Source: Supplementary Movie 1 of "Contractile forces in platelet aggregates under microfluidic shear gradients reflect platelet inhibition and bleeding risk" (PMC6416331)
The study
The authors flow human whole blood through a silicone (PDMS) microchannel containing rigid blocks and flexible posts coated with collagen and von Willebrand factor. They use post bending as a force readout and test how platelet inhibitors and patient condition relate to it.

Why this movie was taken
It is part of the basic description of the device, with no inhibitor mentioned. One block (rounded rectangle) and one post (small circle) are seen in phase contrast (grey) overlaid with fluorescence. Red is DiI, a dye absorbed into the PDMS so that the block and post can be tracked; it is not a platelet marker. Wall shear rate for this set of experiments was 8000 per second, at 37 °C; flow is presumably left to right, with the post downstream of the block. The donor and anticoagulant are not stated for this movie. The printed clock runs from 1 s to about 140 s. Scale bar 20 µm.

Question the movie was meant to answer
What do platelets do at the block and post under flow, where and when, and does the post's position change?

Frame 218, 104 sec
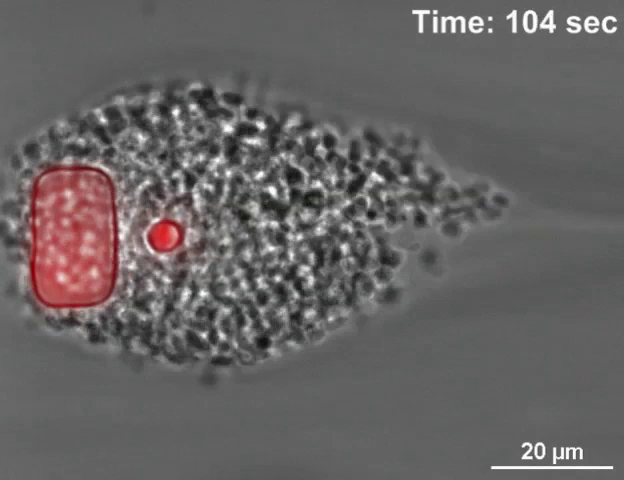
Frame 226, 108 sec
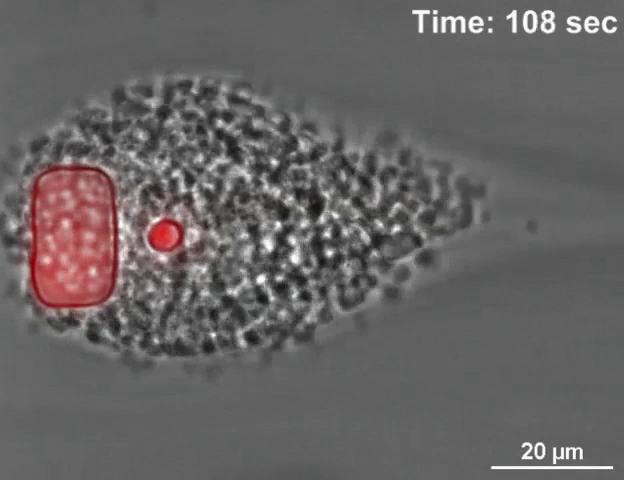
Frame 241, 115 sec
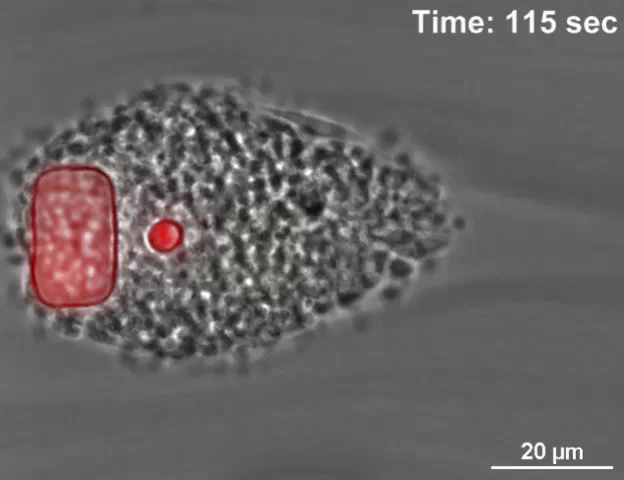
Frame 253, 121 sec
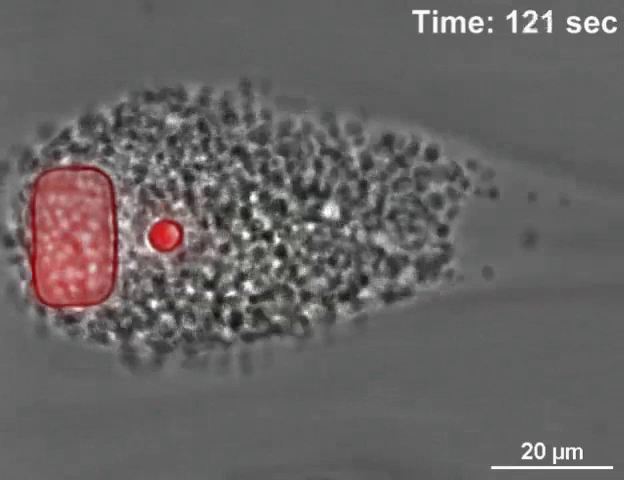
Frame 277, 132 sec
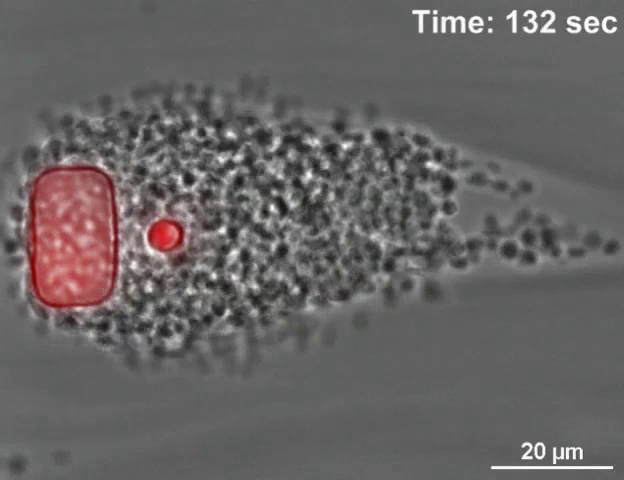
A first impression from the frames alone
The young tail may form a second contraction centre away from the post. The notes' tracking shows platelets 35 to 46 µm behind the post moving toward it after about 108 s, while many nearer ones drift about 0.5 to 1 µm downstream. The two motions converge on a zone roughly 30 µm back, whereas the earlier mass converged on the post. The post does not relax. This suggests (inference) that contraction follows platelet age and centres on the newest mass, so plug shortening and post force can separate. Layers sliding at different heights could mimic convergence.

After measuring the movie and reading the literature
Late platelet tail shortens away from force sensor
In one platelet plug, a tail added late shortens toward a zone about 30 µm behind the force-sensing post while the older platelets nearer the post creep slowly downstream; why this happens was not tested.

What failed or is missing comes first. There is no inhibitor, depth or flow measurement for this event, so its cause is untested. The claim that contraction follows platelet age did not survive: age and position correlate at -0.77, and at fixed distance the age groups overlap. The event was seen in one plug; the only other movie cannot test it.

The motion itself is real. The paper describes platelets moving to the plug's centre while the post bends to the block, and between 50 and 64 s all 213 kept patches at 4-34 µm behind the post moved upstream. At about 96-104 s new platelets build a tail beyond 30 µm, which is carried downstream and then reverses at 106-109 s. Over 108-119 s, 137 of 138 kept patches at 10-28 µm moved downstream, those at 28-34 µm had no net direction, and 37 of 41 at 34-40 µm and 26 of 30 at 40-47 µm moved upstream; backward tracking agrees, with the last zone weaker at 23 of 30. The still zone lies at 31-34 µm in four of four lateral bands, later 27-33 µm in three of four. Platelets on the block stay put.

Is this compaction? Projected area at 22-42 µm falls about 1% per second. Dark spots become denser at 35-45 µm from 110 s, but not at 25-35 µm, where convergence is centred, so compaction is only partly corroborated. Sliding layers within one zone are disfavoured, since each zone shows one dominant displacement peak and a two-layer control shows two; the farthest zone's peak is weak, and different layers at different distances remain possible.

The interpretation is partly supported. Tail contraction is the natural inference, because the tail moves against the presumed flow and the paper's blebbistatin-treated plugs lose force, but elastic recoil is open. A second centre that pulls the older plug is less likely, since that plug drifts from about 97 s, before the tail reverses, and stretches at 6-14 µm. Post and plug do separate for a while: deflection stays near 1 µm, easing about 0.14 µm, then returns to -1.19 µm in the last two seconds.

The paper plots force and area. Kim et al. showed free clots converging on a stationary interior without flow. What remains new is such a zone away from the sensor, under shear, in a single plug. Colour-coded arrivals tracked in depth, with and without blebbistatin, would decide.

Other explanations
1. A true second contraction centre pulling the old plug downstream, e.g. a tail tied to the coated floor. For: a stationary zone for about 30 s; platelet strings form on the floor. Against: near drift is sustained about 10 s before the tail reverses; a free-ended tail cannot by contracting exert net downstream pull on its support (mechanical inference). About 0.15.

2. Layers sliding at different heights. For: 30 µm channel, 15 µm posts, no sectioning; flat spot density at 25-35 µm. Against: one dominant displacement peak per zone from +0.33 to -1.0 µm, while the synthetic two-layer control gives two equal peaks; at 42-46 µm the main peak is weak (0.245 against 0.174 for the next). Different single layers visible at different distances are not excluded. About 0.15.

3. Passive recoil of a tail stretched on arrival, or falling drag. For: downstream then upstream. Against: lasts about 30 s. Flow within the movie not measured. About 0.17.

4. Drift, focus or scale change, duplicated frames. Against: block and its platelets static, duplicates removed, same result forward and backward. About 0.03.

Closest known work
NEAREST OPENED: PMC5668372 (Kim et al. 2017). 3D tracking of 310 platelets in 3 unattached contracting fibrin clots: edge moves inward faster (0.020 µm/s) than interior (0.009), with a stationary centre in their model. Same: a contracting mass converges on its own interior. Differs: fibrin clot, no flow, tens of minutes, no force sensor, no new batch on an older plug. Left as new: in one plug under shear, the still zone lies about 30 µm from the post and the older part moves the opposite way.

PMC6416331 (source, opened): same movie; central translocation and post deflection reported as one process; no late phase or displacement map.

PMC6499828 (opened, passages): clot contraction on micropillars under shear; bulk force readout, no internal divergence in the passages read.

PMC10877441, PMC7368055 (search excerpts only, not opened): myosin in thrombus function; thrombus contraction primed by adhesion. Excerpts mention no second centre.

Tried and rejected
Contraction set by platelet age: pooled data at 120-140 s suggested a peak at 16-24 s after coverage, but age and position correlate at -0.77, and at fixed position the age bins overlap with no common peak (28-34 µm: -0.022, -0.029, -0.018/s; 40-46 µm strongest at 24-36 s). The early plug had no delay. Single-patch layer test: failed its own control (0.147 against 0.11-0.14 in data), replaced by a check. Spectral texture scale: no usable trend. Movie 2 tracking: too noisy. Survivor bias as the cause of convergence: forward and backward tracking agree, though the farthest zone keeps under half its patches. Frame duplication, drift, magnification: rejected.

